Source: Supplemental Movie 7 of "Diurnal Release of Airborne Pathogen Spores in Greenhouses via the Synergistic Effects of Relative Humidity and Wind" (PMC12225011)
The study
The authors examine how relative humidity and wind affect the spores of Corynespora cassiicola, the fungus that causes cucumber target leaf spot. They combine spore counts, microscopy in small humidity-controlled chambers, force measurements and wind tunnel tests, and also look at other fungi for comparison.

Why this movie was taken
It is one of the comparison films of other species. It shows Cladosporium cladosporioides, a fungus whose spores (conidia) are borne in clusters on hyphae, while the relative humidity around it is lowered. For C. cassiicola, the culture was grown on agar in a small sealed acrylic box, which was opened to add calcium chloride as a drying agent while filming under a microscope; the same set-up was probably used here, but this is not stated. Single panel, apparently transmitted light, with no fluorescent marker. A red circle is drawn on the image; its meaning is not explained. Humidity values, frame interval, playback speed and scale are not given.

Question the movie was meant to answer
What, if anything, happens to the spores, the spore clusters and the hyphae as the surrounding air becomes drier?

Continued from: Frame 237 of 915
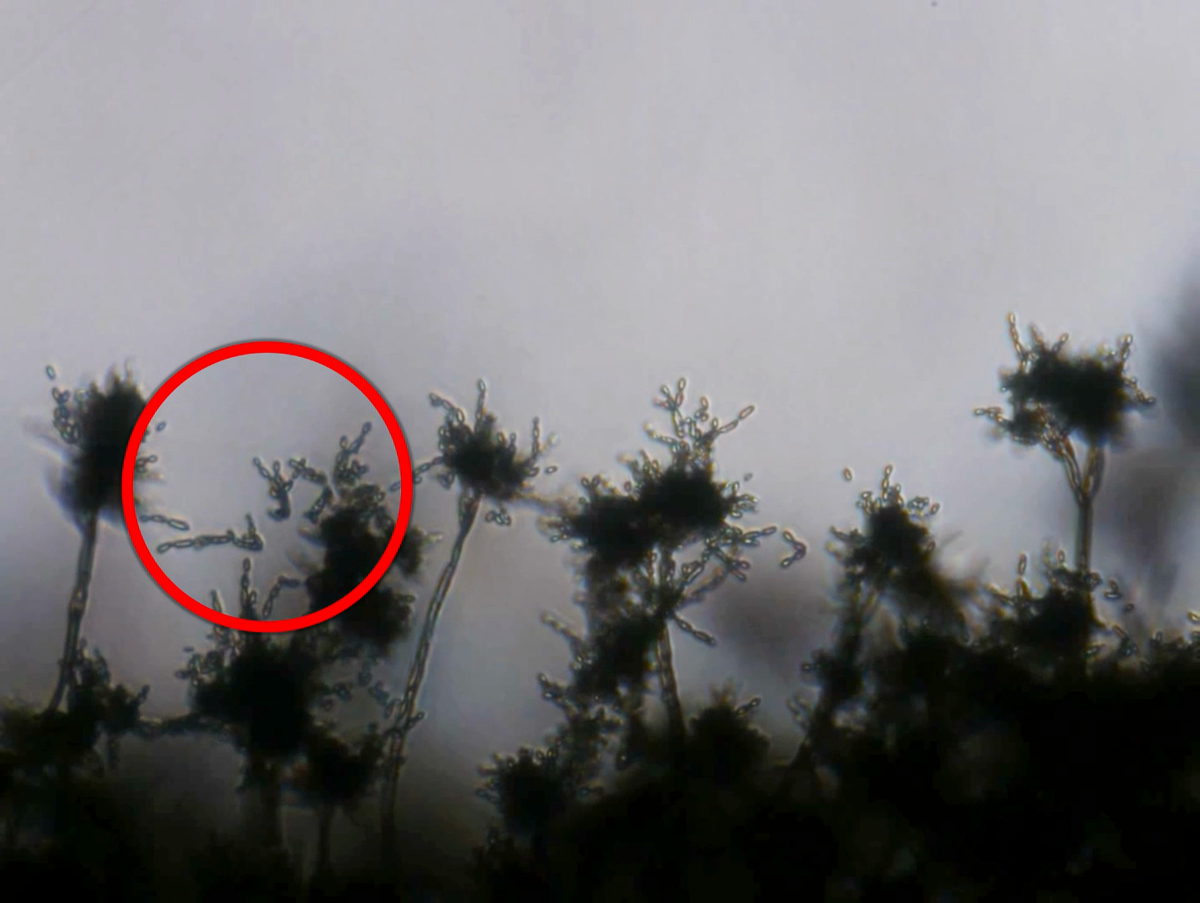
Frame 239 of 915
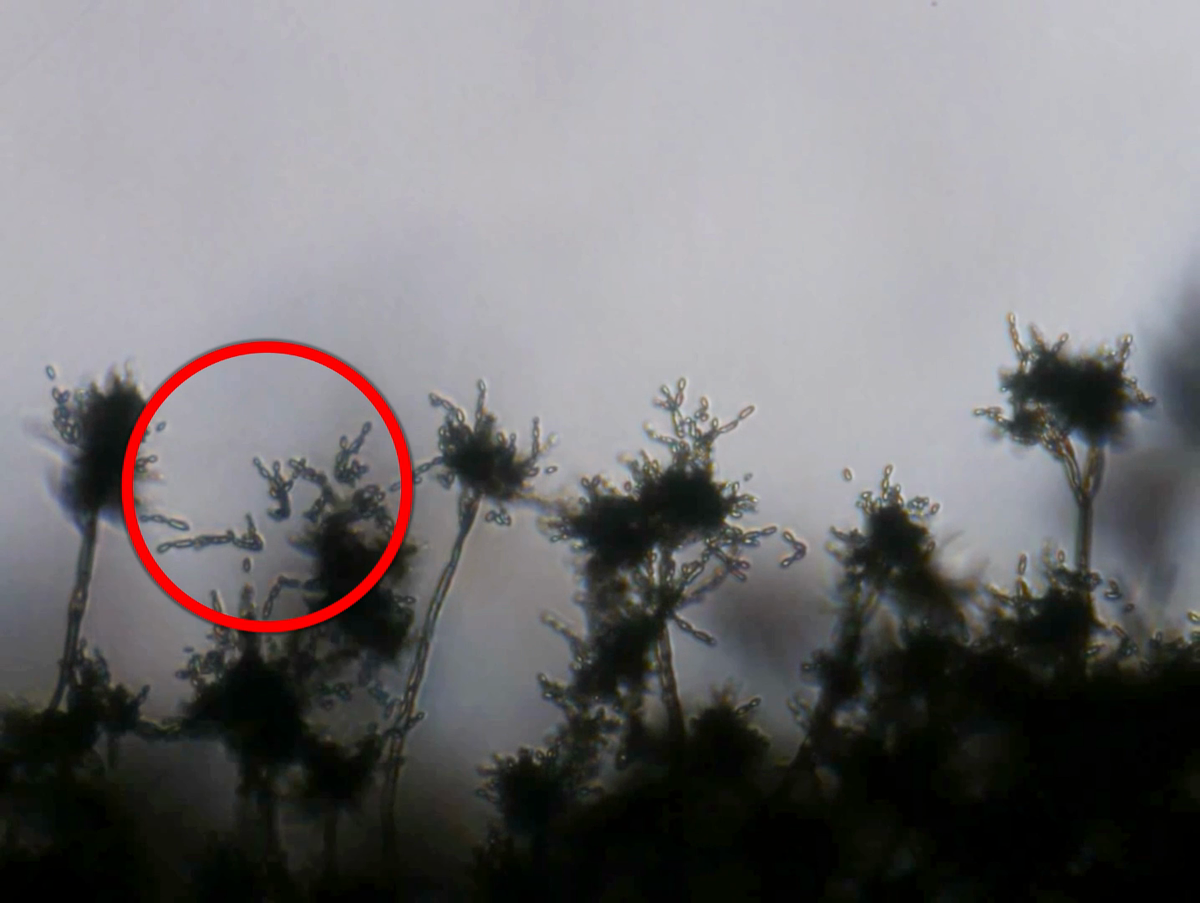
The circled head now moves abruptly within two frames, dropping a little further and swinging back toward the leftmost head, so the earlier slow, one-way slide no longer describes it. The low head beside it jerks down and sideways with its blurred stalk, so the two probably share a drying mycelial or agar support that slipped or tilted after strain built up. Twisting of their hidden stalks is possible, but no rotation can be followed. Refocusing does not explain it, because the sharply focused heads and forked stalk do not move.

The jerk probably breaks a conidial chain, the first likely failure of a spore junction in view. Just before, a sharp, continuous chain stood up from the low head; now only its end conidium stays sharp and in place, while the cells beneath it drop and blur, leaving a clear gap. The end cell had long stood as the tip of this chain, so a break is likelier than two overlapping chains parting. It does not drift away, so something unseen, such as a surface it touches, must hold it.

The sharp chains above the circled head also stay in place, and another group of conidia emerges at its upper side as the dark mass withdraws. Separation is thus likely, but no spore becomes airborne.

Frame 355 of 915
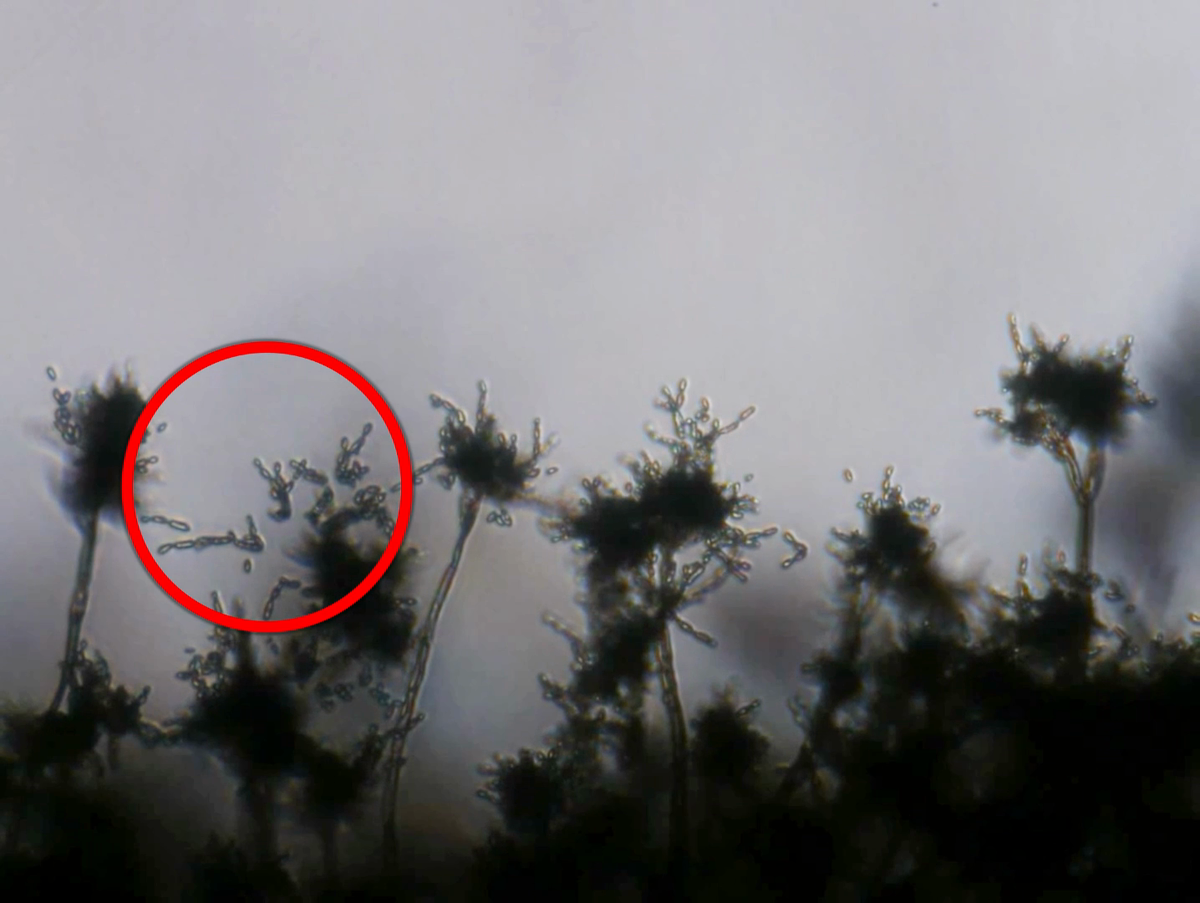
The mycelium or agar behind the sharp plane probably keeps shrinking as it loses water, and it now sinks slowly and steadily, with no second jump as large as the last one. The circled head drops a little further, widening the gap beneath the conidial chains above it and uncovering more of a curved group of conidia at its upper edge. The mat edge also lowers around the central stalk, baring more of its base while its head stays in place. That favours shrinkage of the surrounding mat over collapse of this stalk, although drying hyphae within the mat could contribute.

The sharply focused conidiophores do not bend further, and the fork keeps its shape. Above the low head, the broken chain fades and sinks further while its former end conidium stays just where it was, with clear space on every side, including toward the long chain above. A hidden neighbour could hold it, but an unseen transparent surface is simpler. No conidium visibly leaves, and the slow settling breaks no further spore junction in view; the likely break came with the jerk.

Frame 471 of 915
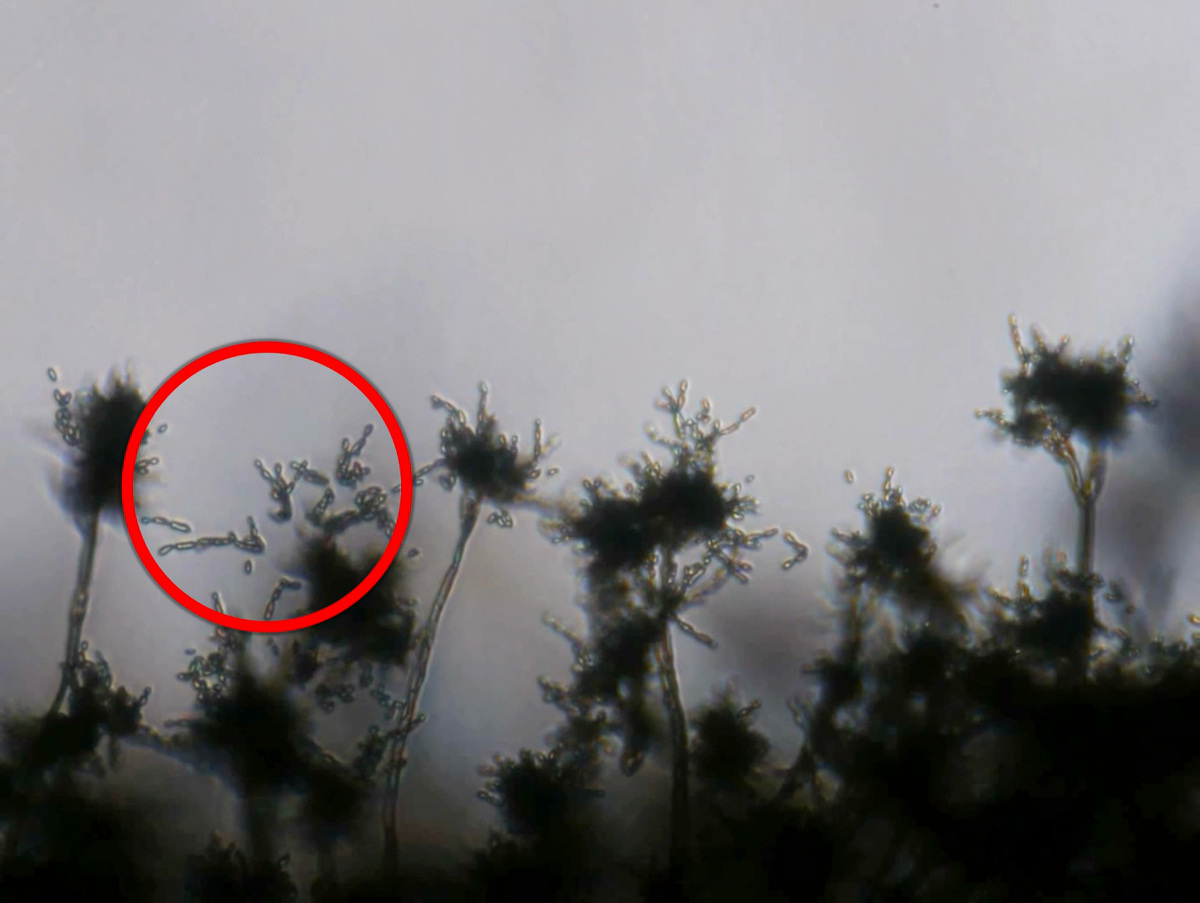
The mycelium or agar behind the sharp plane keeps sinking, probably through continued water loss, slowly in most places but with one abrupt failure. At about frame 437, within two frames, the blurred strand running down from the side head low beside the central stalk vanishes below that head. A rounded stub remains hanging there, and the background beneath it brightens. A second, hidden stalk has probably parted or been pulled clear as the mat beneath it fell away, while the central stalk itself stays still.

The circled head slides lower without a jump, and clear space opens between its dark mass and the curved conidial chain that once seemed to crown it. A small conidial group at its outer side, toward the second tall stalk, also stays in place as the head withdraws.

The stranded chains barely move, so the sinking head is clearly not holding them up now. Some may belong to the second tall head, whose chain reaches toward them, but they could also have stuck to neighbouring chains or to the transparent chamber wall. If they were once joined to this head, their junctions have already parted without the spores becoming airborne. The in-focus stalks and fork show no further bending or twisting, and no conidium visibly departs.

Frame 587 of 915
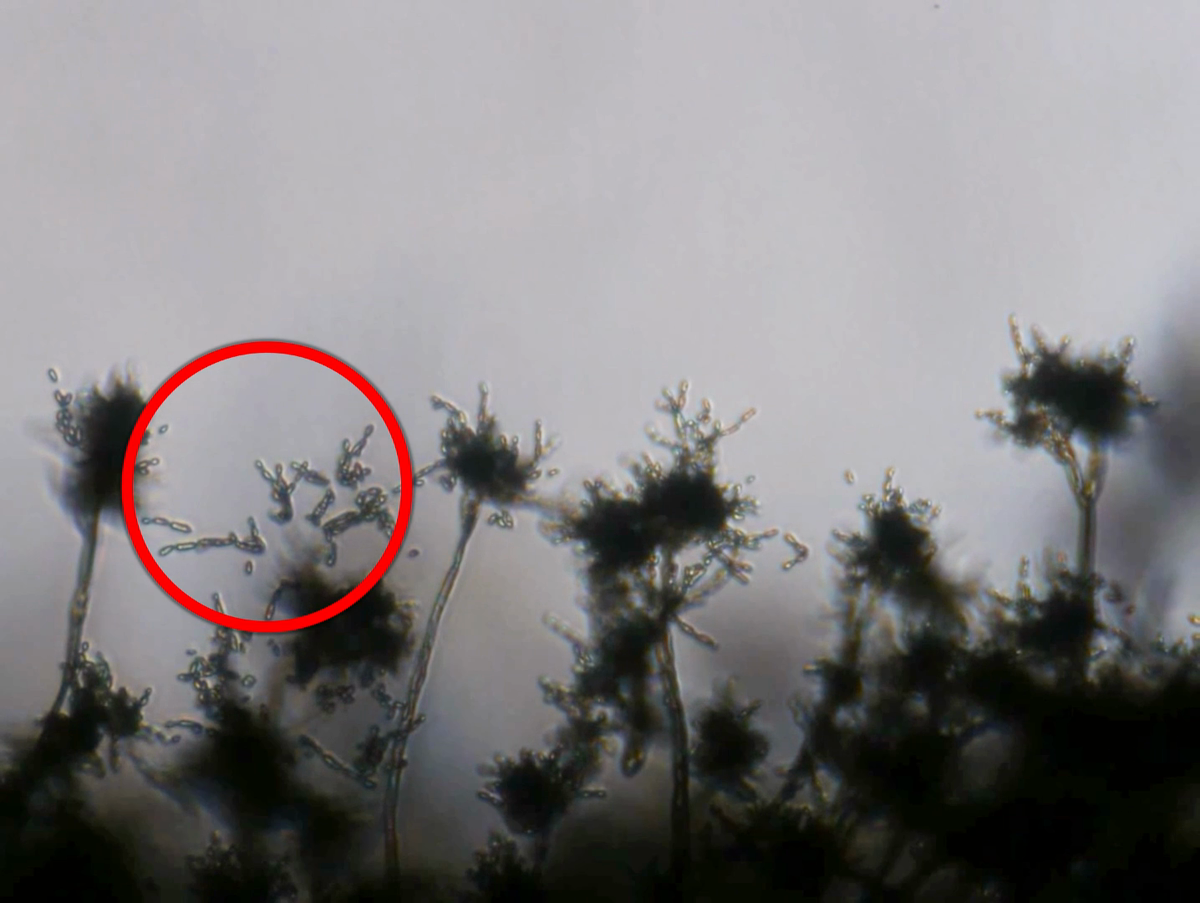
The mycelium or agar behind the sharp plane keeps sinking, probably still losing water, and its slow slide is interrupted by a small slip near frame 539, when the circled head and the low head jerk together toward the leftmost stalk. Both drop over the interval, and the mat falls away from the foot of the second tall stalk, while the stalk itself neither shortens nor bends further.

The sinking heads leave conidia behind at several places. The curved chains keep their position and gain a newly exposed lower tip, the short chain above the low head stays fixed as the circled head slides past it, and clusters below and between the two heads also stay put. So many stalkless, equally sharp conidia holding still favours adhesion to the chamber wall over support from hidden neighbours. They may have been stuck there from the start, or been pulled from the heads as these withdrew; no junction is seen parting here.

Earlier notes therefore took too much from these chains as evidence of strong spore junctions. The sharp stalks may also be partly steadied by the wall. No conidium visibly becomes airborne.

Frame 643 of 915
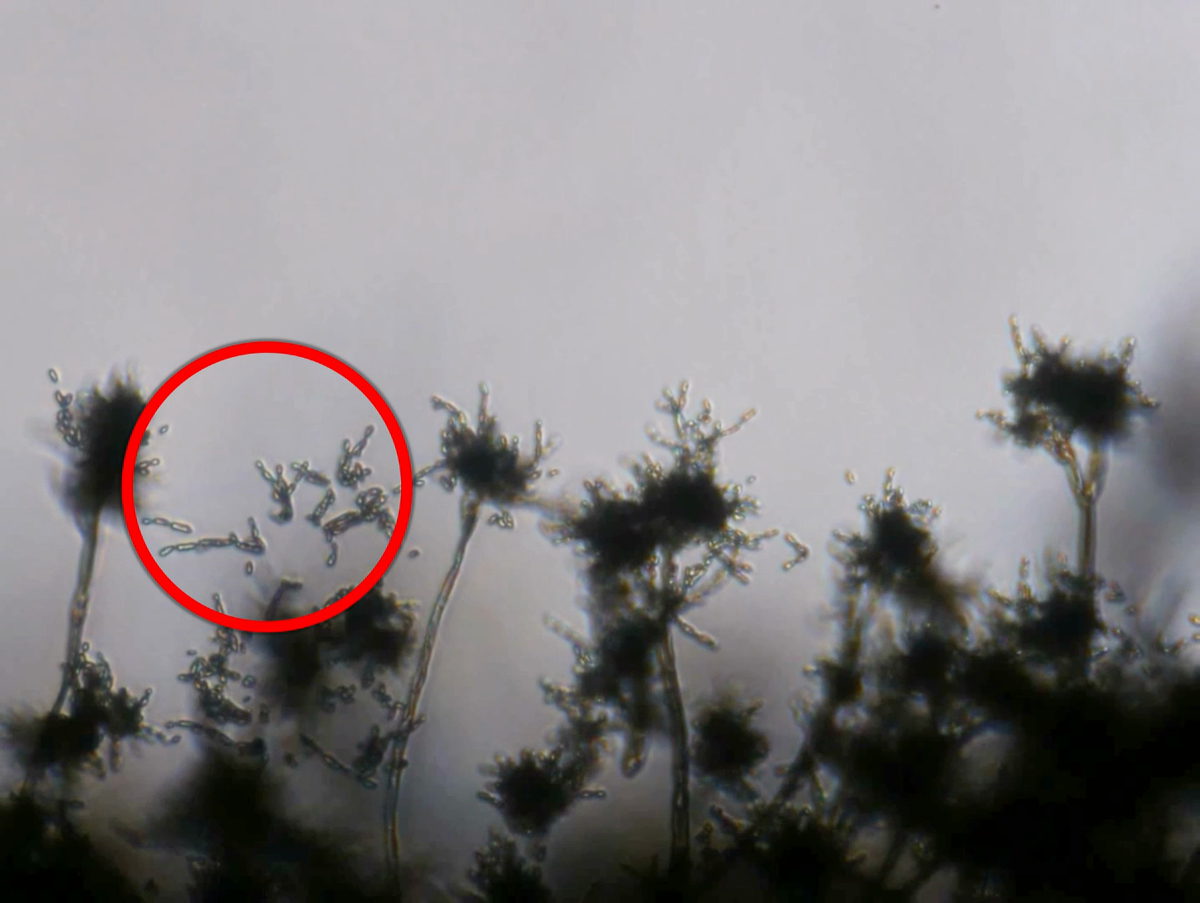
The circled head now comes apart into two masses, as the support behind the sharp plane keeps sinking, probably through continued water loss. Its blurred core slides down and toward the leftmost stalk, while a denser outer part with sharp conidia at its rim stays beside the second tall stalk; a short dark curved fragment stays near the top. Part of the separation is slow, but slips near frames 613 and 641 each carry core and low head a visible step toward the leftmost stalk, as if contacts were failing one after another. Either the sinking core is peeling away from spores stuck to the chamber wall, or two overlapping heads are parting in view, so earlier notes may have been wrong to treat this as one head.

The low head drops too, leaving a branching spore cluster and a nearly horizontal chain behind. This strengthens the case for wall adhesion, and whole clumps rather than single conidia may be staying behind. The mat also retreats below the foot of the leftmost stalk and around stalks farther along, so shrinkage is widespread. The sharp stalks and fork do not bend or twist further, and no conidium visibly becomes airborne.

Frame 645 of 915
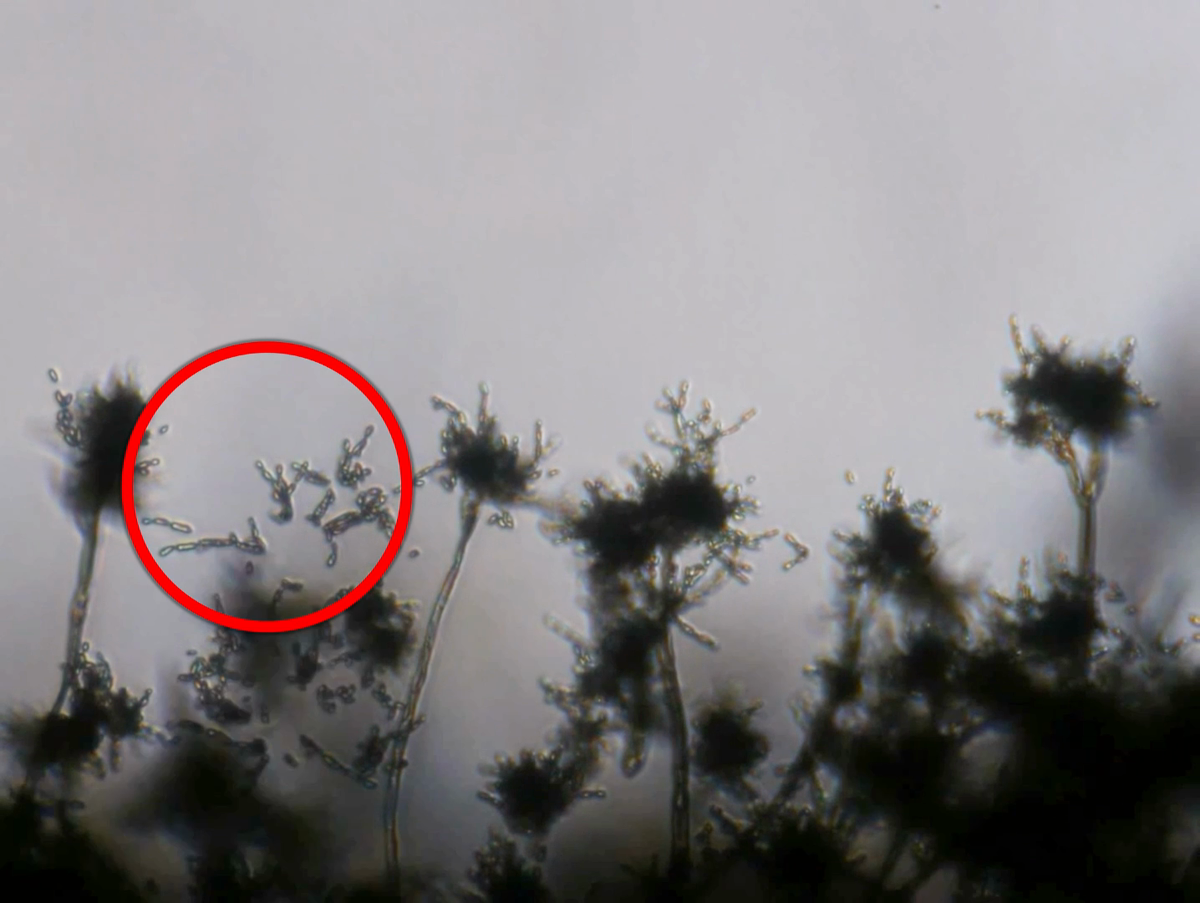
The blurred core of the circled head suddenly springs free, reversing its sinking. Within two frames it jumps up and toward the leftmost stalk, then holds there, and the blurred mass below it also shifts slightly up and to the same side. The denser head beside the second tall stalk, the sharp chains and the other stalks stay put, so neither a nudge nor refocusing explains this. Drying probably built up elastic strain in a hidden stalk or its support while something held the core, until the hold gave way; hygroscopic twisting is possible, but no rotation can be followed.

The core leaves conidia behind: a small group appears where it had been, and the dark curved fragment is reduced to a short, sharp chain. Adhesive contacts with the chamber wall or spore junctions may have failed, though the withdrawing core may simply have uncovered conidia already stuck. This is the largest of the core's slips so far and the first to carry it upward. No conidium visibly flies off.

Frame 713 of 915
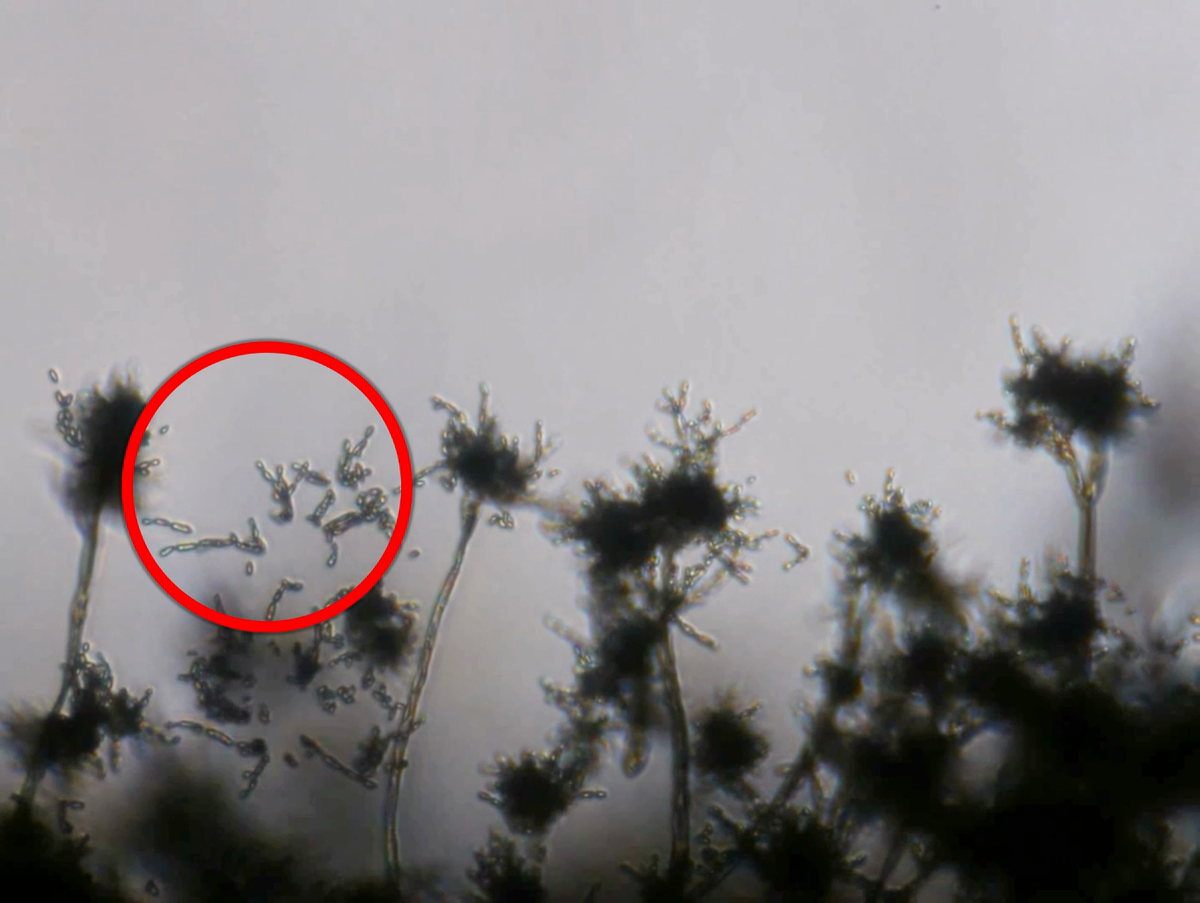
The support behind the sharp plane returns mostly to slow settling after the core sprang free, probably through continued water loss. The blurred core does not recoil. It takes one more small step toward the leftmost stalk near frame 649, then drifts slowly the same way and downward, so it now darkens the conidial cluster there. As it withdraws, it uncovers more of the short chain near the circle's lower edge. Sudden release is thus followed by a smaller slip and then creep, as expected when one contact fails and its load passes to others.

The mat also sinks around the foot of the leftmost stalk, exposing more of its base and the hanging end of a curved chain that stays in place. A gap widens in the mat below the forked stalk, so shrinkage still extends across the colony.

The stranded chains keep their shapes and spacing while their background moves, further favouring adhesion to the chamber wall, though that wall is not itself seen. The sharp stalks and fork do not visibly bend further, and no conidium becomes airborne.

